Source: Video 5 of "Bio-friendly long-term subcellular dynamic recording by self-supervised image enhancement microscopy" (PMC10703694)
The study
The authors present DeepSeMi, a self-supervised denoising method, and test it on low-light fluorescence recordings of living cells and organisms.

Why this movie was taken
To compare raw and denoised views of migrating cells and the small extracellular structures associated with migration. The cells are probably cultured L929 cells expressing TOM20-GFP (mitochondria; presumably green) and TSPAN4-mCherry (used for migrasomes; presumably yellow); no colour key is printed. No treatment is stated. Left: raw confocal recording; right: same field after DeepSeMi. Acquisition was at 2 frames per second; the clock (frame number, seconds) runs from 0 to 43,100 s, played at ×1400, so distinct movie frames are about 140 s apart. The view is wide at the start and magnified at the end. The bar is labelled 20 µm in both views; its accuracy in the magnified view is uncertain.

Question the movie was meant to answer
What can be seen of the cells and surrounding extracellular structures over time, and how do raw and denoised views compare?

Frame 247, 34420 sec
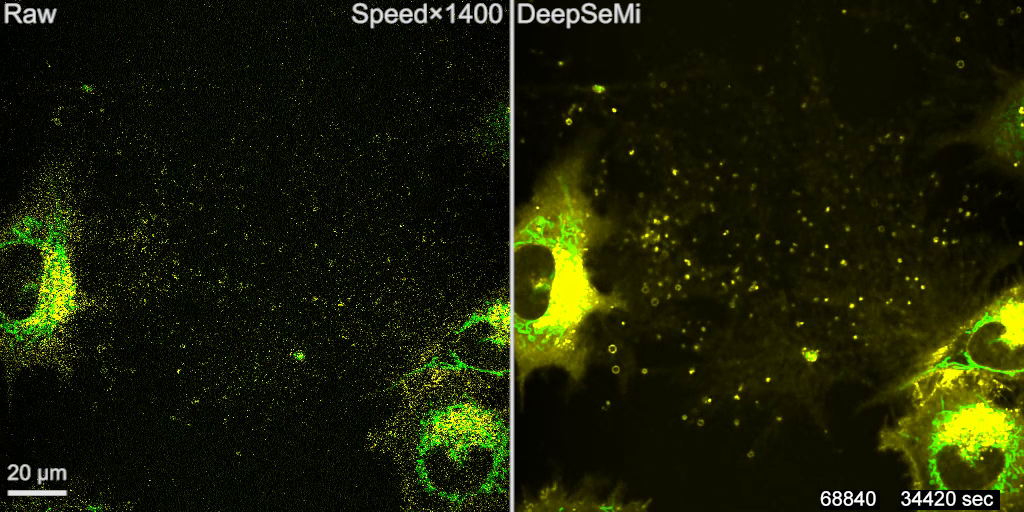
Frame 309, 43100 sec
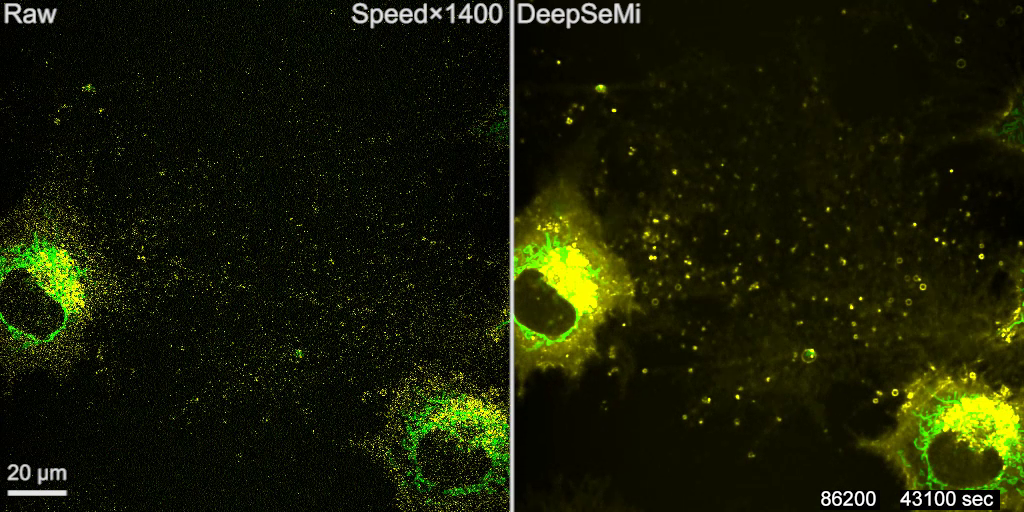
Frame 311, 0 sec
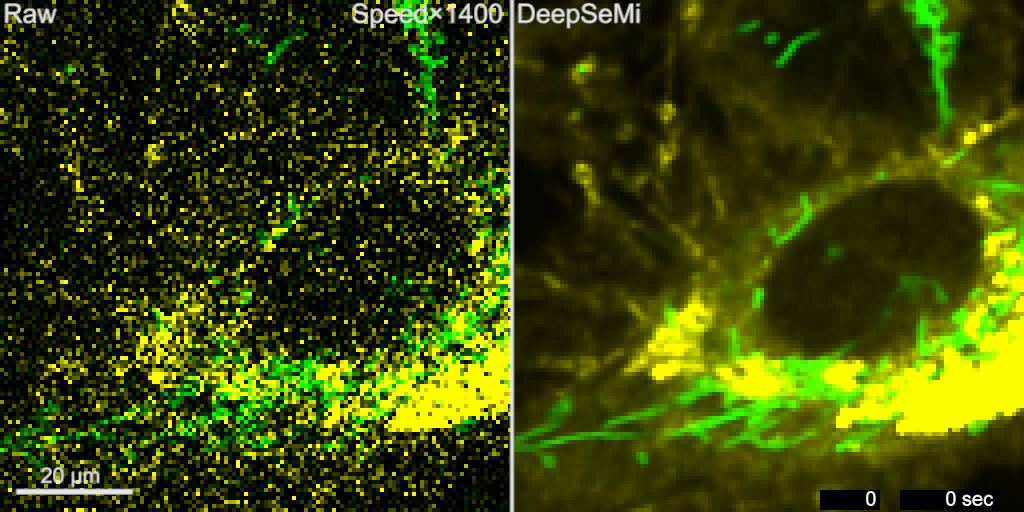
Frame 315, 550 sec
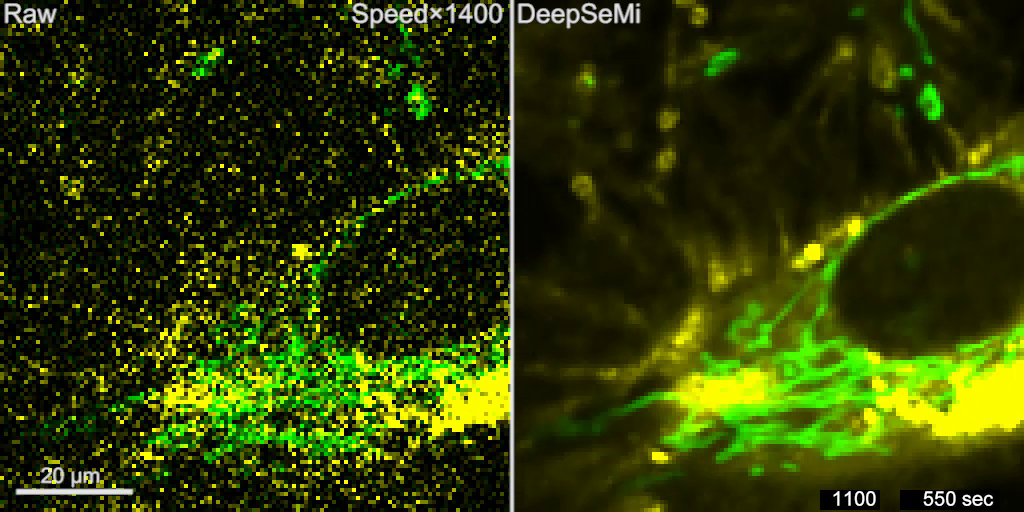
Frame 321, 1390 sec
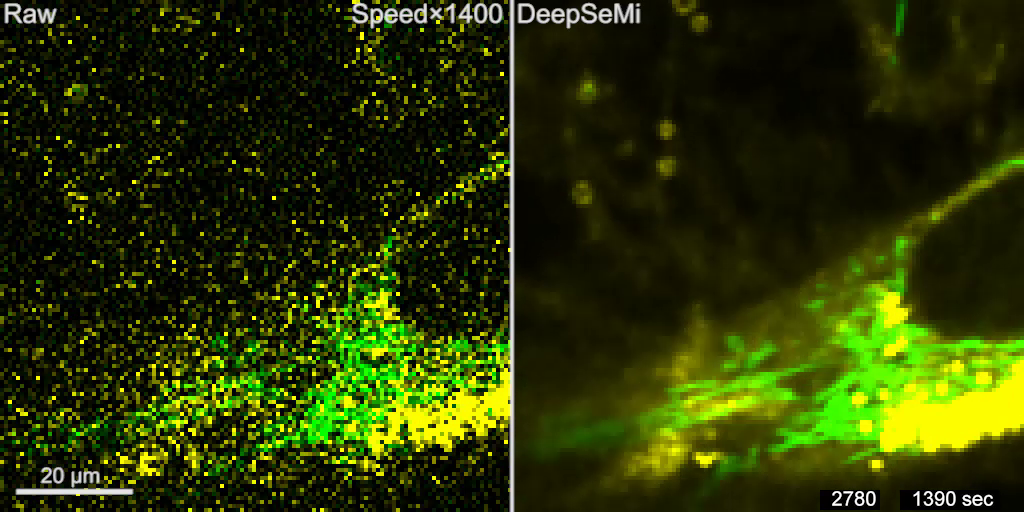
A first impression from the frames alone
A local group of TSPAN4 dots inflates into hollow rings together, while older rings elsewhere collapse. Seen: at 34,700 s this ground holds compact bright dots. By 36,940 s several at matching positions are hollow rings, one much brighter than the rest, and they stay hollow to 43,100 s. The notes stress collapse (ring to dot) and do not describe this late inflation. Late in the same field, two rings beside the left cell collapse in place. Opposite volume changes in one field argue against a shift of focus or medium osmolarity as the sole cause. Known: migrasomes swell on retraction fibres. Inference: the dots are new migrasomes of the retreating upper cell that swell as a batch after it leaves, so lumen volume may follow an age-dependent cycle from dot to ring to dot. The near-synchrony suggests a shared fibre, connected lumens or a common trigger.

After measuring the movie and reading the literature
New migrasomes swell from dots into rings
Five bright dots on ground near a departing cell swelled over one to two hours into hollow bubbles while older bubbles elsewhere collapsed, which is the migrasome growth-and-rupture course the source paper already plots; most of their apparent togetherness comes from being born at about the same time.

Migrating fibroblasts leave retraction fibres behind, and on these grow migrasomes, micron-sized bubbles marked by TSPAN4. The first reader saw a small group of dots near the lower right cell become hollow rings late in the movie while other rings collapsed, and suggested a synchronised inflation.

What is not tested comes first: there is no z-stack, luminal dye or perturbation, so lumen volume, shared lumens and any trigger are beyond this movie.

The event is real. All five sites appear as dots between frames 231 and 243 and widen to rings of about 0.7 µm radius. The raw panel agrees: averaged profiles turn from filled to hollow. Lateral drift is below one pixel. The widening is gradual, not a jump. The two rings beside the left cell do collapse, in raw and denoised views, but after most of the swelling; other rings, nearer by, collapse while the group is still forming, which argues against a focus or medium change.

Most of the togetherness comes from shared birth. At three of the five sites the cell had left about an hour before the dots appeared; at two no edge was detected. Across 38 clear growers in this one movie, the median delay from birth to swelling is 47 minutes, and the group's delays lie within the field's range. When birth times are kept and delays shuffled, neighbours' swelling times are no closer than expected (p = 0.22).

Some measurements point the other way. This group's swelling times are tighter than birth plus random delays predicts (p = 0.04), and neighbours born at about the same time swell slightly more in step (17 pairs, p = 0.015; all 64 growers, p = 0.001). The group was picked for looking synchronous, and the effect among clear growers weakens to p = 0.10 without it and 0.13 without a delay cap. Local coordination is therefore possible but unproven, at about 15%. Collapse times do not cluster significantly.

Video 4 shows the same growth in at least five puncta, by eye; Video 6 shows only ring loss.

The source paper already describes the cycle. It measures 51 migrasomes and plots growth, plateau and rupture, and Fig. 4b shows dot, ring and dot again, apparently from this recording. Dharan 2023 and reviews describe growth on retraction fibres. Only the spatial timing is unreported in what I read.

Verdict: the observation holds; new migrasomes with a dot-ring-dot life course holds; a shared trigger or connected lumens is not established. Interest is low.

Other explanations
1. Local coordination beyond birth (shared fibre tension, parent cell, or connected lumens): about 15%. For: group SD p=0.04, contemporaneous neighbours p=0.015. Against: fades without this group (p=0.10 at 30 px, 0.25 at 45 px); main conditional test p=0.22; three nearby dots swell much less; no fibre joining all five is visible. Cause untested.
2. Focus change: about 1%. Against: (861,299) stays a dot, nearby rings collapse while the group forms, raw profiles become hollow. No z-stack.
3. Denoiser artefact: below 1%; raw averages show the rings.
4. Different objects drifting in: below 1%; static sites at 280 s steps.
5. Global osmolarity: about 1%; growers start throughout the movie.

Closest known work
Nearest: PMC10703694 (source, opened). Same cells, marker and growth-plateau-rupture cycle. Left as new: only the spatial timing analysis.

PMC9950420 (Dharan 2023, opened at passages): swellings on retraction fibres recruit TSPAN4 and grow to microns; some shrink back. Same growth; NRK cells with membrane dye. No membrane dye here, so order of events cannot be compared.

PMC11473597 (review, opened at passages): nucleation, maturation, expansion; hours to form; detached migrasomes rupture or are engulfed.

PMC9023195 (review, opened at passages): growth after cells leave, TSPAN4 recruitment during growth, rupture.

PMC10397319 (search abstract only, not opened): PI(4,5)P2-Rab35 recruitment before migrasome formation.

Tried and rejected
TSPAN4 loading before the lumen opens: suggested by the denoised panel (38 of 38 sites, signal at 80% by median 12 frames, radius by 39), but that display saturates and aligned raw signal keeps rising during swelling (676, 811, 1006, 1112 over about 1,000-5,000 s). Not claimed. The late/early intensity ratio near 1 was circular and dropped.

Simple neighbour tests on birth and swelling times (both p<0.001) do not separate cohort birth from a trigger; replaced by the conditional test in a check. The r=0.99 correlation was dropped as evidence.

Growers with delays over 60 frames: 8 of 72, only 1 of them a clear grower; results are given with and without them.

Grower counts depend on the rule: 35 of 153 late-detected sites with a strict 1 px rise, 72 sites with a per-frame rule. Many dots never visibly open.

Clustering of collapses near frame 247 (three rings): not significant.

